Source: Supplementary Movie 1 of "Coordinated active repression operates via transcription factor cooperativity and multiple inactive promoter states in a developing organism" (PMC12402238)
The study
The authors film transcription of developmental genes, including snail, in single nuclei of living Drosophila embryos, and use mathematical modelling to ask how transcription is regulated over time.

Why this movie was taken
It is the basic recording of the endogenous snail gene, tagged by CRISPR with 24 MS2 repeats in its 3' UTR (label: snail MS2). The tagged allele comes from the father, so the embryo is heterozygous. Red is His2Av-mRFP, a histone marking nuclei and chromosomes. Green is maternally supplied MCP-eGFP, which binds MS2 RNA; active transcription sites appear as bright nuclear spots, over diffuse unbound protein. The view is the ventral region, around the presumptive midline. There is one panel, with the nuclear cycle (Nc 13, Nc 14) at top right. Stacks of 30 planes, 0.5 µm apart, were taken every 4.64 s. The movie begins at mitosis. The clock reads 00:04 at first and 11:04 at last; frame count and interval indicate that it restarts after 60 min, giving about 71 min in total. No scale bar is visible.

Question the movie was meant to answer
When and in which nuclei is snail transcribed during nuclear cycles 13 and 14, and does its activity change over time?

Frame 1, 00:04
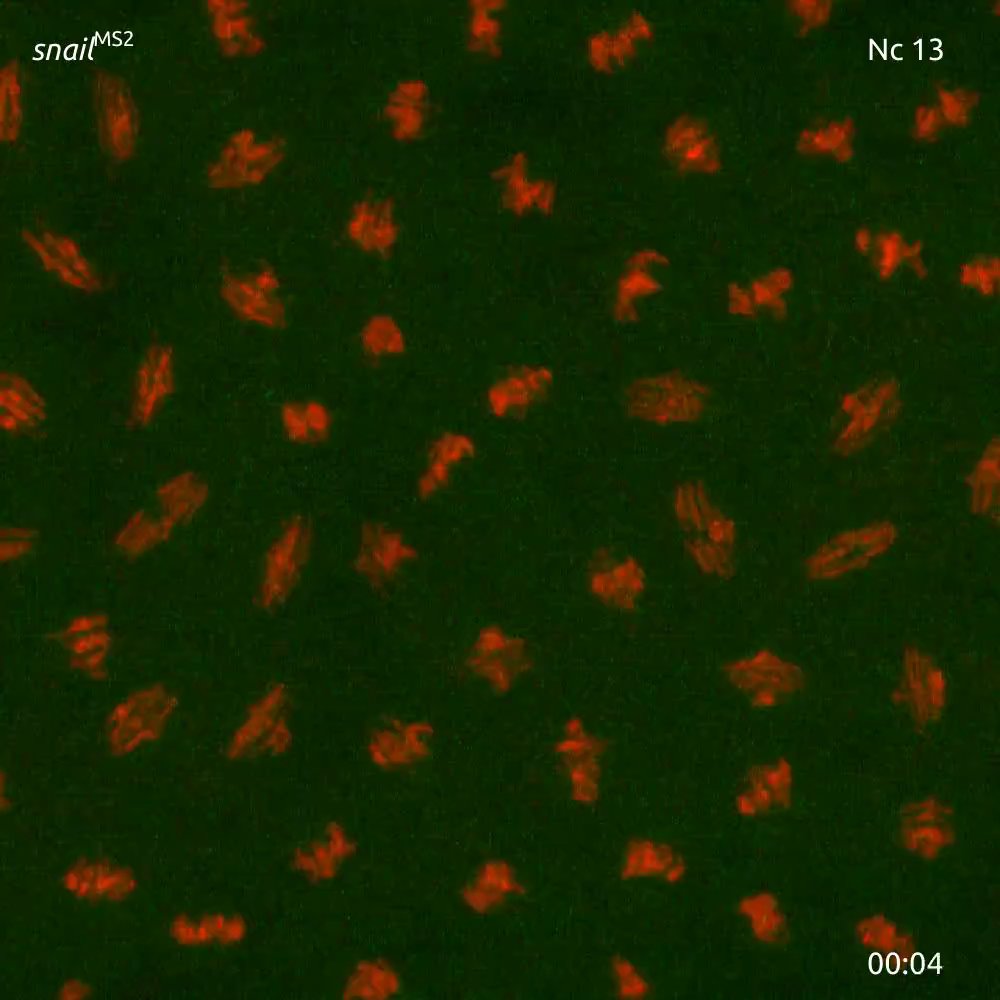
The embryo is still a syncytium: its nuclei share one cytoplasm beneath the surface and divide nearly in step, without complete cell membranes between them. In ventral nuclei, the maternal Dorsal gradient and its target Twist are known to switch on snail, which encodes a repressor that keeps neuroectodermal genes off in the future mesoderm and prepares these cells to invaginate. Here only the paternal allele carries MS2, so each nucleus has one reporting locus. Because the repeats lie in the 3' UTR, MCP-eGFP gathers there only after polymerases have crossed most of the gene, and spot brightness reports how many tagged nascent transcripts are present. The experiment follows when each locus turns on and how its output changes.

Now the nuclei are in the mitosis that leads into nuclear cycle 13. His2Av marks compact, ragged chromosome masses, probably at or near metaphase, while others are drawn into parallel strands, as expected when chromatids are pulled apart in anaphase. Neighbours are therefore slightly out of step. No MCP spots are visible and the protein is diffuse, so snail transcription is undetectable, consistent with condensed mitotic chromosomes generally being silent. Which nuclei will express snail cannot yet be told.

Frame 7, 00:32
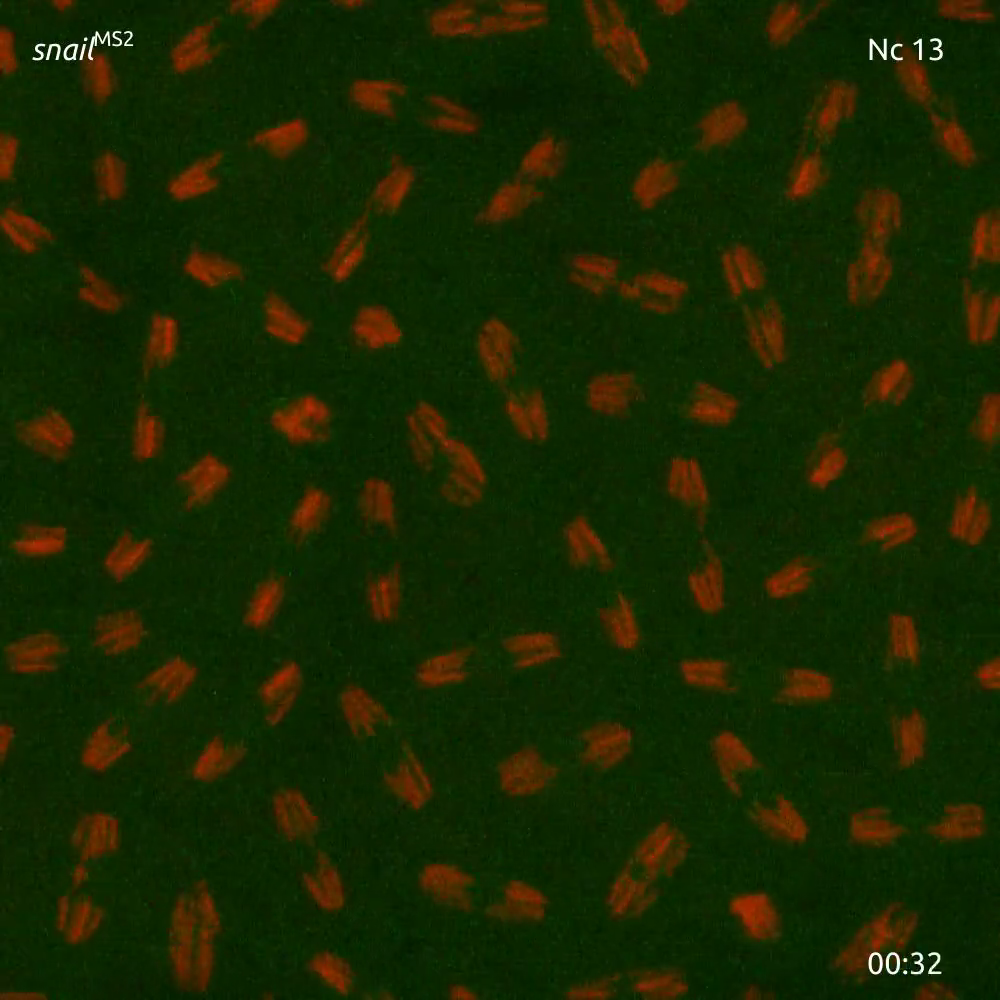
Most nuclei have now passed through anaphase, giving each daughter one copy of the paternal snail-MS2 allele. Within 28 s, the compact His2Av masses became strands stretched along the spindle axis and then paired sister sets. Many sets trail arms toward the midzone, as expected when centromeres lead toward the poles, and thin His2Av bridges still join some pairs, probably the last long arms to separate. In anaphase generally, APC/C activation lets separase cut cohesin, and spindle microtubules pull the chromatids apart.

Neighbouring nuclei separate within seconds of each other, but some patches lag, with a few pairs still barely parted. This fits a mitotic wave through shared cytoplasm, although its direction is unclear. A few masses remain single; they may be late, or dividing along the viewing axis.

MCP still forms no spots, so snail transcription remains undetectable. Reactivation would normally await chromosome decondensation and nuclear reformation, followed by the polymerases' run to the 3' repeats.

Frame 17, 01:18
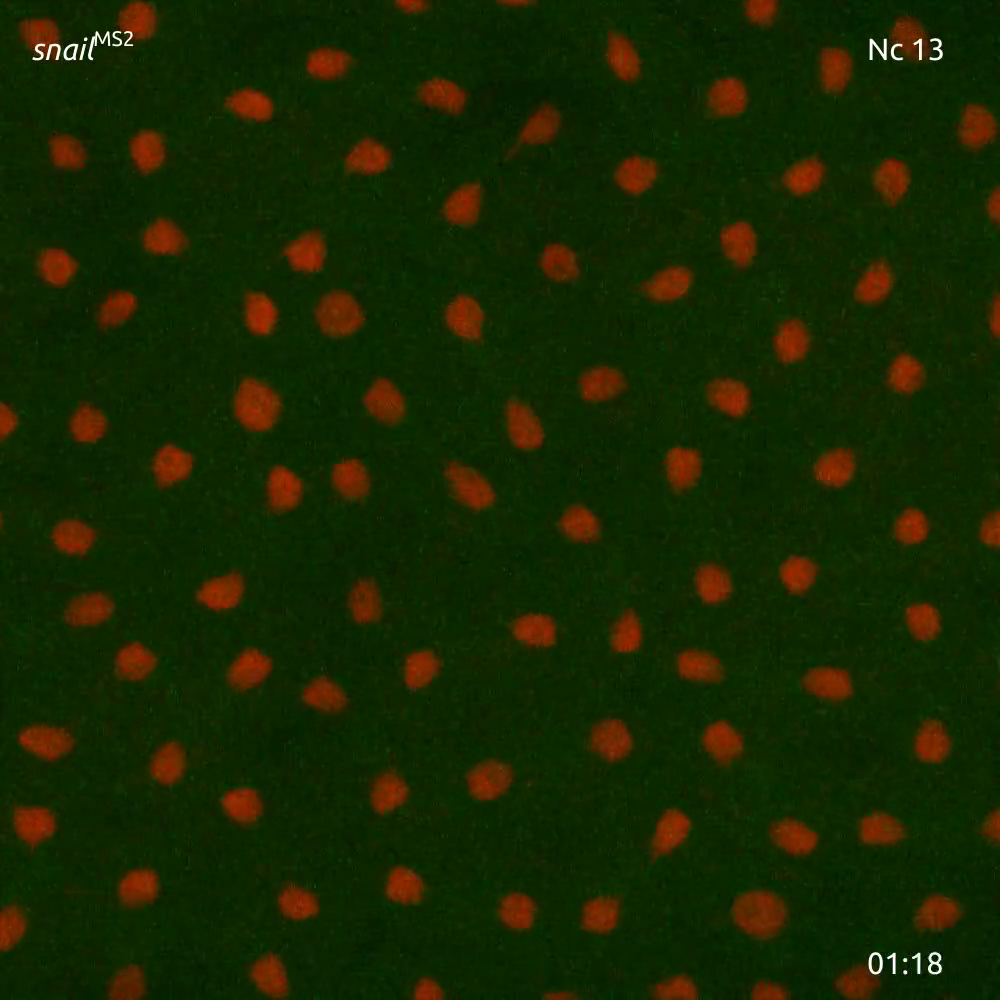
The nuclei are leaving anaphase and entering telophase, so each daughter now packs its chromosomes into one compact body. His2Av shows the trailing arms drawn in by about 01:00, after which the masses round up and lose their visible strands. Sisters move apart mainly in the first half of the interval, probably by spindle elongation (anaphase B), and late pairs reach a spacing similar to their neighbours', so the lag was a delay rather than a failure. One pair keeps a thin chromatin bridge until about 01:09, and a tail remains on one sister. Nuclear envelopes are probably reassembling, though none is labelled.

The few masses that stayed single are now larger and rounder and have not split sideways. This favours division along the viewing axis, with sisters superimposed, although failed segregation cannot be excluded.

MCP remains diffuse with no spots: chromatin is still compact, and little time has passed for snail to restart and for polymerases to reach the 3' repeats.

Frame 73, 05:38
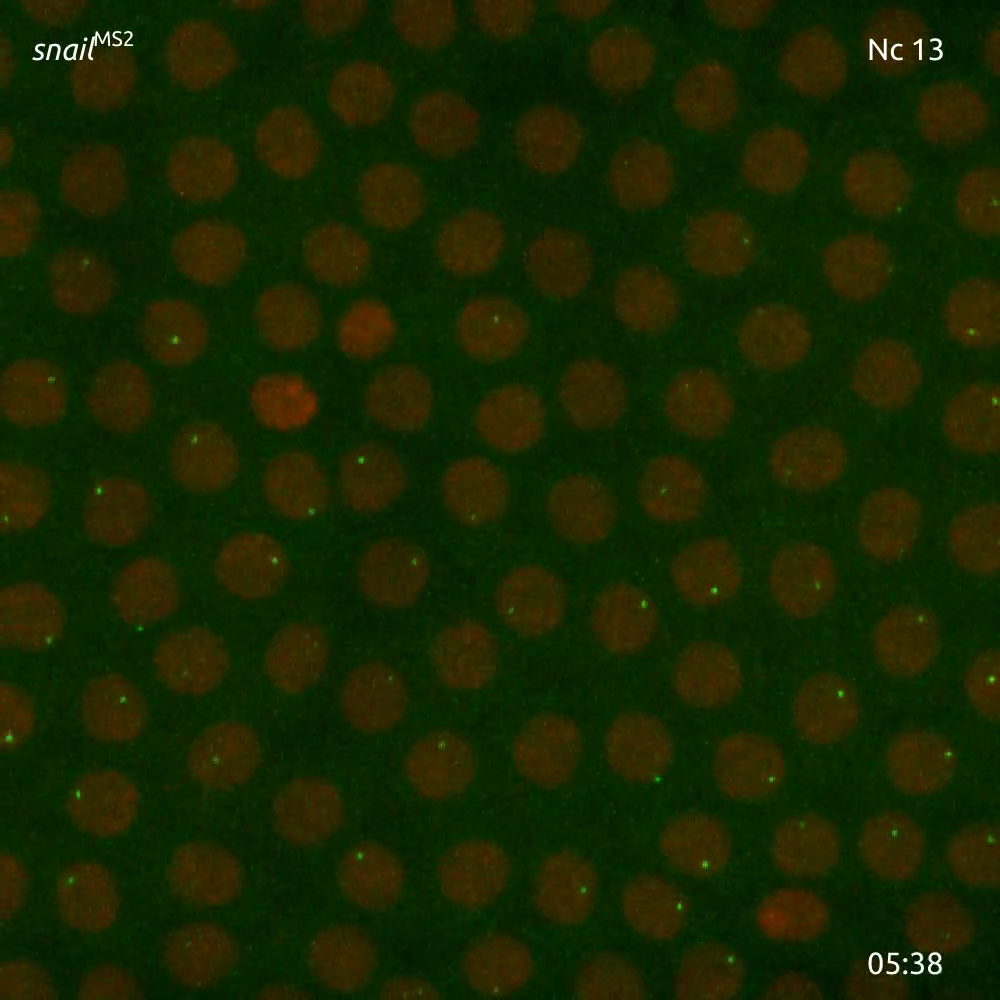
The new nuclei re-enter interphase and many restart snail. By about 01:55 the compact chromatin is opening, and nuclei then swell and round up through 04:05 while His2Av dims as chromatin spreads through a larger volume. The first clear MCP spots appear between 04:05 and 05:01, and by 05:38 more nuclei have them and many are brighter. These nuclei show one spot each, as expected from a single tagged allele. Because snail is short, most of the delay probably reflects chromatin reopening, activator return and promoter firing rather than elongation. Onset is staggered even between neighbours, and one side of the field is largely silent, either beyond the snail domain or simply later.

The three large undivided masses fail to decondense normally, staying strongly His2Av-labelled and becoming lumpy, without a clear snail spot. This weakens my superimposed-sisters reading and favours failed segregation. In other fly embryos, such damaged nuclei are commonly dropped from the cortex.

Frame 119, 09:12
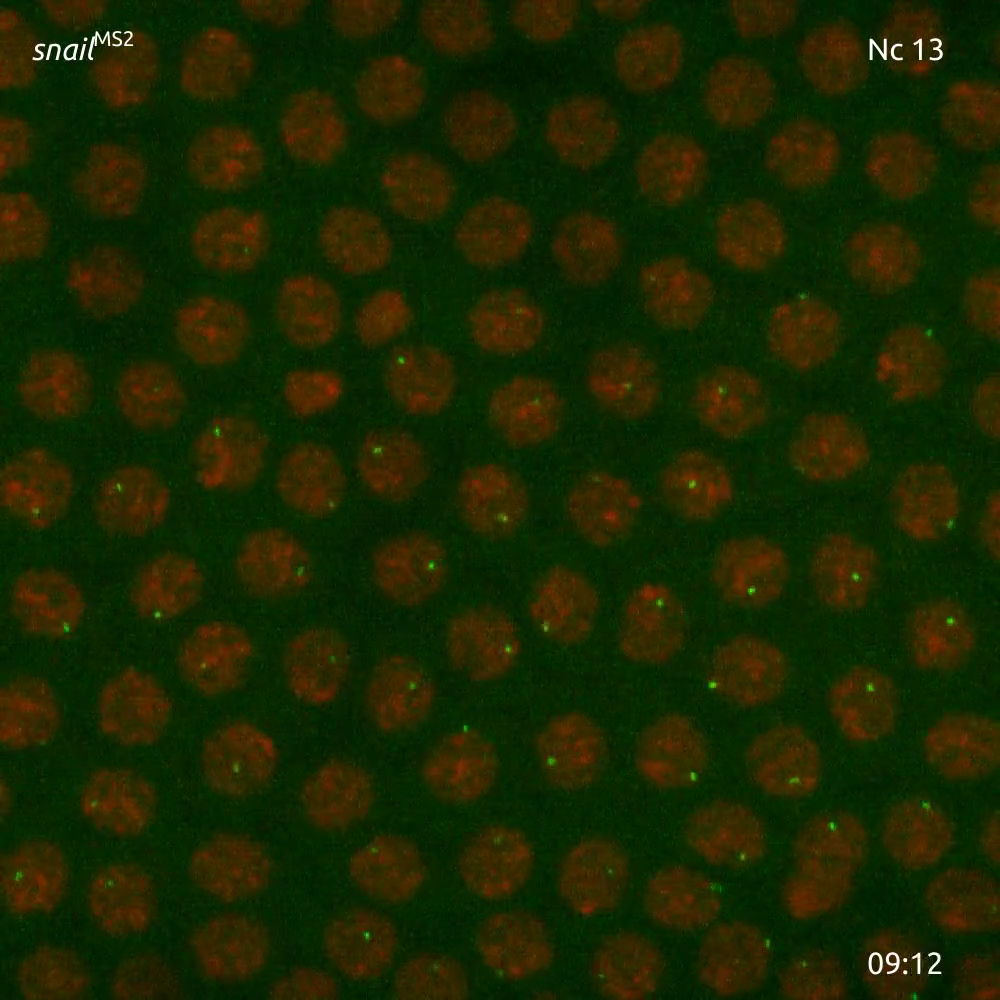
Snail-expressing nuclei now hold a broad, sustained output through mid-cycle 13. Additional loci fire soon after 05:38, some by 06:15, and most nuclei in the active territory keep an MCP spot. Output is not steady: one locus fades almost completely near 06:52, then recovers by 08:35, suggesting a temporary drop in initiation, perhaps burst-like. The mostly silent side stays so long after its neighbours start, favouring a spatial limit over simple delay. Several nuclei near that limit lose their early spots, so activity there is less durable, probably because activator input is marginal.

His2Av becomes coarser from about 08:07, as chromatin compacts locally, perhaps in late-replicating regions or as early mitotic preparation; snail remains active. Some spots look elongated or double, possibly replicated sister loci.

Two damaged nuclei show progressively smaller profiles, consistent with shrinking or sinking from the cortex. The third comes to abut or overlap an active neighbour; fusion cannot be inferred.

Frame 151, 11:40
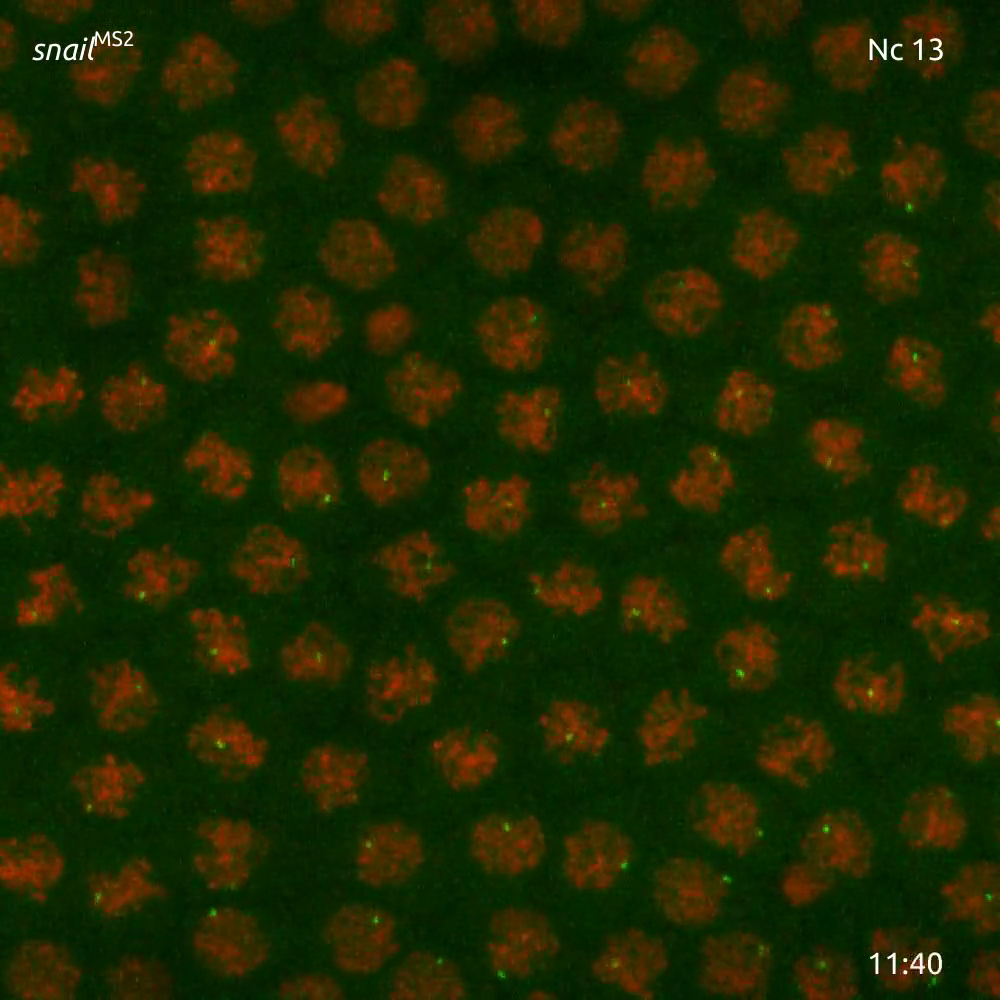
The nuclei enter prophase of the next mitosis, and snail output holds almost undiminished until condensation is well advanced. His2Av coarsens gradually, then after 11:12 quickly resolves into thick threads and ragged masses, as expected when rising Cdk1 activity drives condensin loading. This progression suggests that the coarsening from 08:07 was at least partly early mitotic preparation.

Snail remains active well into this process: a locus silent at 09:12 turns on around 10:26–10:54, and a fading one recovers by 11:12. Some spots become double, supporting replicated sister loci. At 11:40 the field holds nearly as many MCP spots as at 10:54. The first loss is local: in the central band the summed spot brightness is down by about a quarter, and a few of the most condensed nuclei have lost their spot, while both flanks keep their output. Initiation has probably begun to stop there while remaining polymerases finish or are released.

That central band condenses ahead of both its flanks, one snail-active and one mostly silent, so mitotic timing does not simply follow snail activity.

Two damaged nuclei stay compact and smooth without resolving threads, suggesting they no longer follow the cycle. The third retains a distinct outline beside its neighbour, arguing against fusion.

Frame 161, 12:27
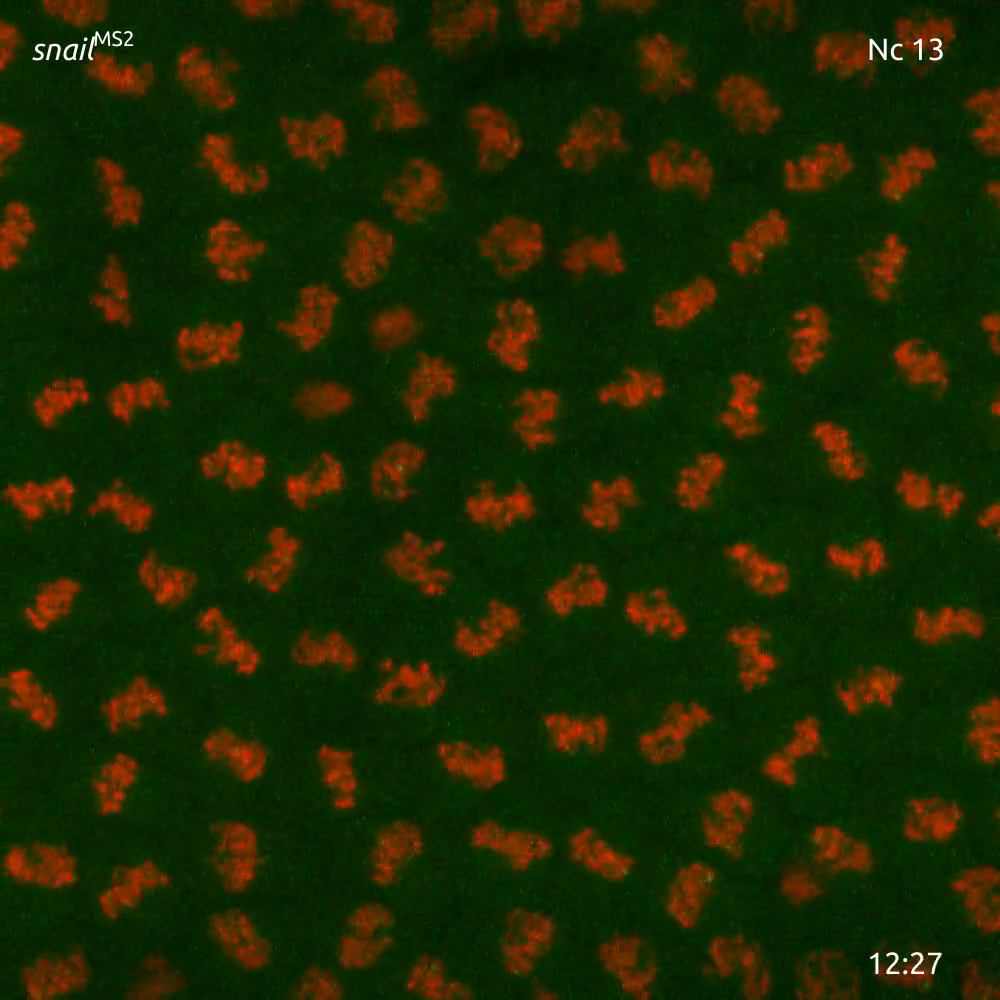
The nuclei move through prometaphase toward metaphase, and snail transcription is almost completely shut off. His2Av shows open clusters of threads drawing into short, ragged bars between 11:49 and 12:08 in the central band, with both flanks following and still partly rounded at 12:27. Spindle microtubules are probably gathering chromosomes at the midzone; no sister separation is visible yet.

Many MCP spots survive at 11:49, most vanish by 12:08, and only faint traces remain at 12:27. The last signals sit in later nuclei, including one whose chromatin still forms an open ring beside already compact neighbours. Shutdown therefore seems to follow each nucleus's own mitotic progress rather than one embryo-wide moment. Loss within tens of seconds fits polymerases running off a short gene once initiation stops, though forced release of unfinished transcripts is equally possible.

The damaged nuclei form no bars and blur or dim, consistent with sinking. The third stays separate as its neighbour condenses, further opposing fusion.

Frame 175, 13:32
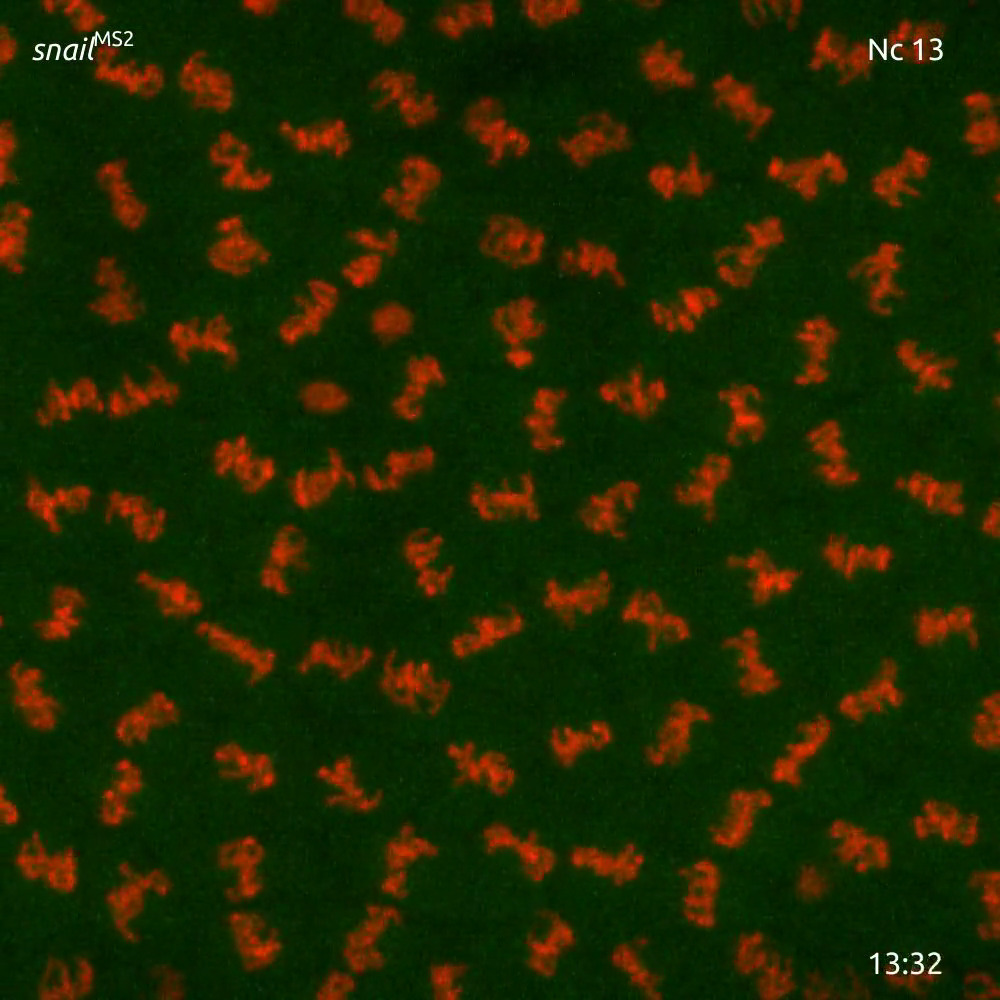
The nuclei finish congressing chromosomes and hold near metaphase, with snail silent. Early in the interval the lagging flanks draw their rounded chromatin into bars, largely catching up with the central band, although one nucleus still has ring-like chromatin, either late or seen end-on. His2Av then shows narrower, sharper plates with projecting arms. Spindle microtubules probably hold the centromeres near the midzone while arms extend outward. Plates tilt and lengthen, but no clear parallel sister sets appear, so anaphase has not visibly begun. In mitosis generally, the spindle checkpoint restrains APC/C until kinetochores attach; that may set this pause.

The faint MCP traces are lost and no persistent spots reappear, so shutdown now covers all nuclei in view, whatever their earlier snail activity.

The third damaged nucleus fades beside its normally condensing neighbour, probably sinking. The other two are brighter and sharper than at 12:27, so I withdraw progressive sinking for them; they remain smooth and compact, outside the normal cycle.

